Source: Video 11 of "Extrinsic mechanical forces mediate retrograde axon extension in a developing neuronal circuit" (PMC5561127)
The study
The authors film living zebrafish embryos between about the 12- and 24-somite stages, while the olfactory placode, a cluster of sensory neurons beside the brain, takes shape. They follow cell position, cell shape and the cytoskeleton, and test what moves the cells.

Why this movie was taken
It is one of the movies made to see actin in individual placode cells at different phases of their movement. Wild-type embryos received transplanted cells from a donor expressing Utrophin-GFP (green, an actin probe) and mbCherry (magenta, cell membranes), so only scattered cells are labelled; overlap of the two looks white. No drug or ablation is mentioned. There is one panel. The dashed line in the first frame probably marks the brain surface, as dotted lines do in other figures, with the placode cells to its right. The meaning of the green arrows on the last frame is not given. The printed clock runs from 0 to 90 min; frames are probably 10 min apart. The scale bar is probably 10 µm, as in the matching figure.

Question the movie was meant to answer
Where in these cells is actin found over time, and how do cell shape and position relative to the dashed line change, if at all?

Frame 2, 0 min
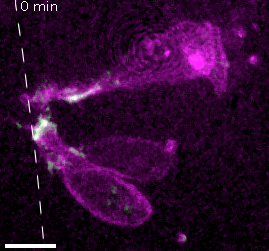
The olfactory placode is a cluster of neurons assembling beside the developing brain, which their axons must reach. Mosaic labelling isolates a few cells: mbCherry outlines their membranes, and Utrophin-GFP reports filamentous actin. An axon can lengthen by a growth cone crawling forward on actin protrusions, or by its tip staying anchored while the cell body moves away. A cell body that moves itself might also build actin protrusions at its front or a contractile cortex at its rear, although Utrophin alone cannot report myosin contraction. The movie therefore asks where actin sits as cell bodies and tips change position relative to the probable brain surface (dashed line).

At the start, the cells are already polarised toward that line. The upper cell sends a slender process to it from a cell body roughly 30 µm away, whereas the lower, oval cell tapers through a short, thick neck. A fainter neighbour lies beside this neck, so ownership of some signal there is uncertain. Actin is concentrated at the brain-facing end of the lower group and along part of the upper process, probably in adhesive or protrusive structures. The lower cell body has only weak internal spots and no obvious actin-rich cortex. A single frame cannot show which end moves.

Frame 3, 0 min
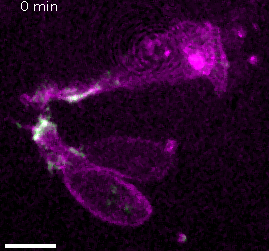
The cells have not changed, because this is the same time point (clock still 0 min) with the dashed line removed. It therefore says nothing yet about movement or actin turnover.

Without the line, the brain-facing ends are easier to read. The actin-rich end of the lower group carries a faint, thin membrane extension pointing further toward the brain, with a small actin spot near its far end, and the tip of the upper process also reaches slightly past where the line was drawn. Short actin-positive wisps lie between the lower end and the upper process. These are probably fine protrusions, such as filopodia, touching the brain surface or neighbouring cells, but a still image cannot separate exploring protrusions from stable attachments. The line is best treated as an approximate boundary, so whether these ends stay put while the cell bodies move has to be judged from the later frames.

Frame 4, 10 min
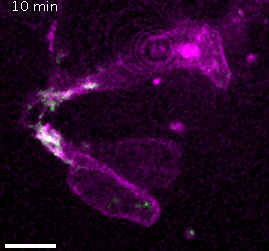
The lower cell is stretching along its axis while its brain-facing end stays nearly in place. Its outer pole lies about 2 µm further from the brain and its body is narrower, yet the actin-rich end has shifted by less than about 1 µm. The faint neighbour's outer edge has moved out by about 1.5 µm too. This fits an anchored tip with a receding cell body better than a crawling growth cone, but one 10 min step is weak evidence, and slight rotation or a focus change could contribute.

The upper end is less fixed: the membrane lobe that crossed the line has withdrawn about 3 µm, leaving a faint thin loop toward the lower end. Actin has reorganised as well. The compact cap at the lower end now extends back along the narrowed neck for several micrometres, probably as filaments bundling there, although a neighbour's overlapping process could add signal. The upper process has gained actin at its brain-facing end, while its earlier long streak has broken into patches. The lower cell body keeps only internal spots, the brightest now nearer its outer pole, with no actin-rich rear cortex or outward-leading protrusion visible.

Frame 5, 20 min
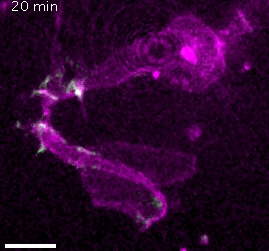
The lower cell's brain-facing end holds its place while its body keeps receding. The tip is within about 1 µm of its earlier position, the outer pole is about 1.5 µm further out, and the neck has lengthened. The faint neighbour's outer edge has moved about 3 µm the same way, so outward displacement is not unique to one cell. This favours axon lengthening from an anchored tip, though a change in focal plane could exaggerate it.

The lower cell's dense actin cap has largely dispersed without the tip letting go, so a large actin mass is probably not needed to hold it. Small actin foci and a short spike remain there, with patches along both sides of the neck, possibly in overlapping cells. Two actin patches now lie at the outer pole, and one fills a short membrane point there. This could be a brief outward protrusion or a crumpled edge, since the flank beside it has become concave; it is not a continuous rear cortex. The upper cell's body rounds up with little outward movement, while its process regroups actin into a bright focus and branched tip protrusions. A membrane strand now bridges the upper and lower ends, probably a contact between them.

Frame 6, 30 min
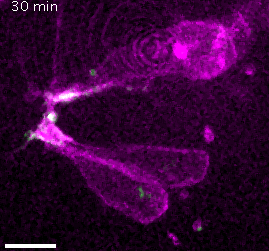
The cell bodies are not moving out in step. The outer edges of the neighbour and the upper cell each lie about 2–2.5 µm further from the brain, while the lower cell pauses, its outer pole changing by only about 1 µm or less and its body looking broader. The neighbour's outline now tapers toward the same brain-facing region as the lower cell, so actin there may belong to either or both. Those ends stay clustered near their earlier position, with only a 1–2 µm shift, mostly along the brain surface, still favouring retained attachment. From them a fine actin-containing filament, probably a filopodium, now reaches about 5 µm past the dashed line's former position toward the brain side, so the held end also explores.

Actin concentrates at the brain-facing ends as the neck patches fade. The upper process loses its branched tip protrusions, pulling back about 2–3 µm, and its compact focus becomes a streak about 5 µm long, probably bundled filaments. A new actin-rich spot sits on the membrane bridge between the two ends, possibly at a contact. The upper cell's bright internal membrane compartment has drifted about 3 µm toward the brain since 0 min, opposite to its outer edge, so contents and outline do not move as one. The lower cell's pole patches have gone, leaving internal spots, so no actin-rich rear cortex persisted.

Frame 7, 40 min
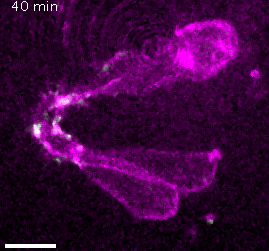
The lower cell resumes its outward movement after the pause: its outer pole and its neighbour's outer edge each lie about 2 µm further from the brain, while the upper cell body barely advances. The brain-facing end of the lower pair stays within about 2 µm of its former place, so the pair lengthens mainly from the body side.

The compact end region opens into two thin strands, up to about 4 µm apart, that converge where the necks begin, roughly 10 µm behind the foremost tip. These could be the separate axons of the two cells or branches of one, although the inner strand also leads toward the upper process's end. Traction from the receding bodies may be drawing them out. Actin gathers in a dense spot at the foremost tip, with smaller foci along the other strand, probably at adhesions or protrusions. The upper process's actin streak shortens into a focus with scattered patches behind it. The lower cell's internal spots have nearly vanished, and no actin-rich rear cortex accompanies its movement. The neighbour's bright outer corner is mainly membrane, possibly an adjoining fragment.

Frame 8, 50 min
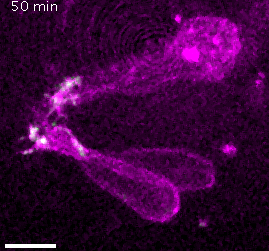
The cell bodies nearly stall while their brain-facing ends become highly protrusive. The outer poles of the lower and upper cells move by only about 0.5 µm, and the neighbour's edge does not advance, so body movement is intermittent and is not driven directly by these actin bursts.

The lower pair's end now spreads as a continuous membrane web where two strands were seen. Those strands may therefore have been edges of one flattened, growth-cone-like terminal rather than separate axons, although overlapping cells remain possible. Actin lines the web's inner edge, in dense foci at its front, and in a new spike reaching about 2–3 µm past them toward the brain. The foremost focus itself shifts less than 1 µm, which fits exploratory filopodia on a held end better than sustained crawling.

The upper end's compact actin focus becomes a branched structure, with fine threads toward the lower end that may be contacts. The cell bodies still lack an actin-rich rear cortex, and the neighbour's bright corner now lies apart, supporting a separate fragment.

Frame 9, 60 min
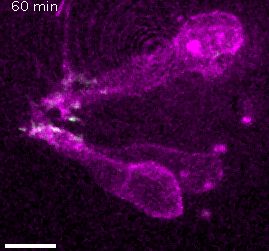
The lower pair's brain-facing end stops spreading and consolidates into a narrower, straighter shaft, while its foremost part stays within about 1 µm. The web's raised edge has collapsed and the spike toward the brain has gone, leaving only a small actin spot ahead. The dense front foci have become a streak along the side facing the upper process, probably bundled filaments. Such consolidation is known in growth cones, but here the end again remodels without clearly advancing.

The upper end disperses its actin into scattered patches, and its membrane extends about 2 µm toward the brain, so this end is less fixed. A bright actin focus lies between the two ends, possibly at a contact. A thin membrane strand runs along the brain surface to the upper process; a similar strand was visible there from 10 to 40 min, so it is probably a lasting structure, perhaps another cell's process, passing in and out of focus rather than a new outgrowth.

The neighbour's outer edge recedes by about 1.5 µm and the upper body by only about 0.5 µm. The lower cell's pole barely moves, but its body becomes rounder and more distinct from its neck. None shows an actin-rich rear cortex.

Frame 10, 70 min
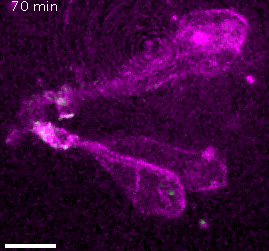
The lower pair now looks more axon-like: a compact terminal about 9 µm long sits on a visibly thinner shaft, while its attached end shifts by only about 1 µm. The wide neck has thinned mainly because the lower cell's brain-facing flank has drawn back by 2–3 µm. Its outer pole moves only about 0.5 µm, so cytoplasm may be gathering into the body, although a focus change could also narrow the neck. The neighbour's and upper cell's outer edges each regain just under 1 µm.

Actin leaves its streak and spreads through the swollen terminal, with foci on the flank away from the upper process. A faint, actin-poor membrane patch lies about 4–5 µm ahead; it may be a new protrusion or another cell. The spot between the two ends becomes a rod about 3 µm long, probably bundled filaments in a protrusion or contact, while the upper end keeps one main focus. An internal actin spot reappears in the lower body, still without an actin-rich rear cortex.

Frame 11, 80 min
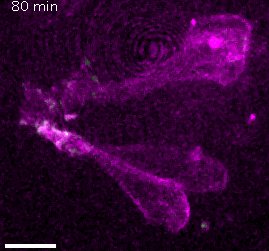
The lower cell body shifts by 2–3 µm, but mainly along the brain surface: its distance from the brain grows by less than about 1 µm. Only about 1–2 µm of the shift lies along the cell axis, and the dense terminal's thick front moves back by 1–1.5 µm, so total length barely changes. The shaft and the other bodies also shift in this direction along the surface, whereas the terminal does so by less than 0.5 µm. The bodies therefore appear to swing around held ends, probably carried by surrounding tissue, rather than each pulling away. An actin-positive membrane spot remains about 3 µm ahead of the terminal, perhaps a point of attachment. Attachment therefore looks compliant rather than rigid, and this step alone does not show lengthening.

The terminal stretches to about 12 µm, with actin mainly along the side facing the upper process, and the body becomes a smooth teardrop, consistent with tension along the axis. The upper body's contents shift outward about 3 µm, though its outer edge advances under 1 µm. Its end spreads into a faint membrane fan as the main actin focus disperses. The lower body's internal actin spot disappears, and neither body forms a continuous actin-rich rear cortex.

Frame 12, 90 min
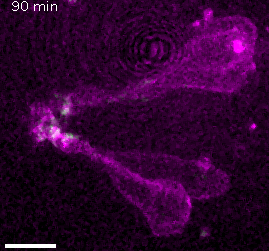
The lower pair's brain-facing end keeps its hold while reorganising again. The actin-positive spot ahead of it disappears, yet the thick terminal does not recoil, so my suggestion that this spot was an anchor now looks weak. The terminal widens into a lobed membrane mesh with several actin foci, bending toward the upper cell's end, probably a growth-cone-like structure, though membrane from the upper cell may be mixed in.

The upper cell's faint fan draws back about 2 µm. Actin gathers into a focus beside the lower terminal, with only faint patches along the process, close to the noise. The upper body tapers smoothly into this process; its bright internal membrane compartment shifts outward 4–5 µm, but its outer edge only about 1 µm, so contents move more than the cell.

The lower bodies again shift mostly along the brain surface, by about 1–1.5 µm, as does a fragment beside the neighbour. The upper body's outer part does not share this, so regional tissue movement is likelier than drift of the whole field. Over 90 min, intermittent body displacement, largely retained ends and no persistent actin-rich rear cortex favour retrograde axon extension, possibly with bodies moved by outside forces, which this movie does not test.

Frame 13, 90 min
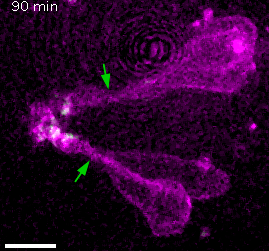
The cells have not changed: this is the same 90 min time point shown with stronger contrast and arrows. The weaker Utrophin-GFP signal along the upper process therefore cannot mean actin loss, nor can the brighter terminals mean actin gain.

The arrows point to the slender shafts linking each brain-facing end to its cell body, probably marking them as axons. In the lower pair, the thin, actin-poor shaft begins just behind the actin-rich terminal, where a broad neck stood at the start. This fits an axon drawn out between a held tip and a displaced body, although the shaft also thinned as the body's flank withdrew. The upper cell already had a process at 0 min, so its axon's origin was not filmed. Actin remains concentrated in the terminals rather than in a rear cortex, but only perturbing forces or adhesion could show what moves the bodies.

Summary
Olfactory placode neurons must link cell bodies to the brain by axons. The movie's title card places it in the lateral phase, when bodies move away from the brain. The lower pair and the upper cell are already polarised toward the probable brain surface at 0 min. Over 90 min, the outer edges of the lower cell, its neighbour and the upper cell move roughly 8, 10 and 6 µm away from the brain, in unequal, intermittent steps; after 70 min the lower bodies shift mostly along the brain surface instead. The lower pair's brain-facing end stays within about 2–3 µm, so the distance from tip to body grows. Its broad neck becomes a thin shaft by 70–90 min, partly because the body's flank withdraws.

Filamentous actin keeps remodelling in the terminals: a cap at 0 min, smaller foci and neck patches at 20, a filopodium at 30, spikes and a web at 50, a compact terminal at 70, and a lobed mesh at 90. Retained attachment plus body displacement favours retrograde axon extension, which later work also describes in this placode, with axons staying attached to the brain as bodies move laterally [PMC11666240]. Neither forces nor adhesion were tested here. In a companion movie of the study (Supplementary Movie 12), a cell whose axon was cut still moves laterally with its neighbours, so the body does not seem to need its axon's attachment to move; outside forces probably contribute.

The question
The movie answers partly. Utrophin-GFP is strongest at brain-facing ends and processes, which hold about 75–90% of the displayed signal at every time point. The bodies carry transient spots, some bright at 10–30 and 70 min, and at 20 min one fills a short point at the lower cell's outer pole. No actin-rich rear cortex or outward protrusion persists, although the display cuts weak signal to black, so a faint cortex could be missed. Comparing 0 with 90 min, the bodies lie further from the dashed line while the lower pair's end stays near it, and a thin shaft replaces its neck. The upper end is less fixed and its process predates filming. Total displayed Utrophin signal falls by more than half over 90 min, which could be bleaching, focus or real loss. Few cells, overlap, shared movement of the bodies along the surface and a line drawn only at 0 min also limit certainty, and Utrophin cannot report myosin activity.

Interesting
1. The lower end holds while its actin cap disperses (0–20 min) and spikes come and go (50–70 min). Attachment may rely on small, stable adhesions rather than bulk actin. Confidence: moderate for the holding, low for the mechanism. Test: image adhesion proteins with actin at faster intervals, then cut the tip by laser and measure recoil.

2. The terminals of the upper and lower cells are joined by a membrane bridge (20–30 min), exchange fine strands (50 min), have a rod-like actin structure between them (70 min) and lie almost together at 90 min. Neighbouring axons may adhere to one another, an early step in bundling. Confidence: low, because membranes overlap. Test: label each cell differently and disrupt candidate adhesion molecules in single cells.

3. The upper cell's bright membrane compartment first moves about 3 µm toward the brain (0–30 min), then about 9 µm outward between 50 and 90 min, mostly after 70, while the cell's outer edge advances only about 3 µm in that later period. Organelles may reposition within the body. Confidence: moderate for movement, low for identity. Test: co-label Golgi, centrosome and nucleus, and acutely perturb microtubules.

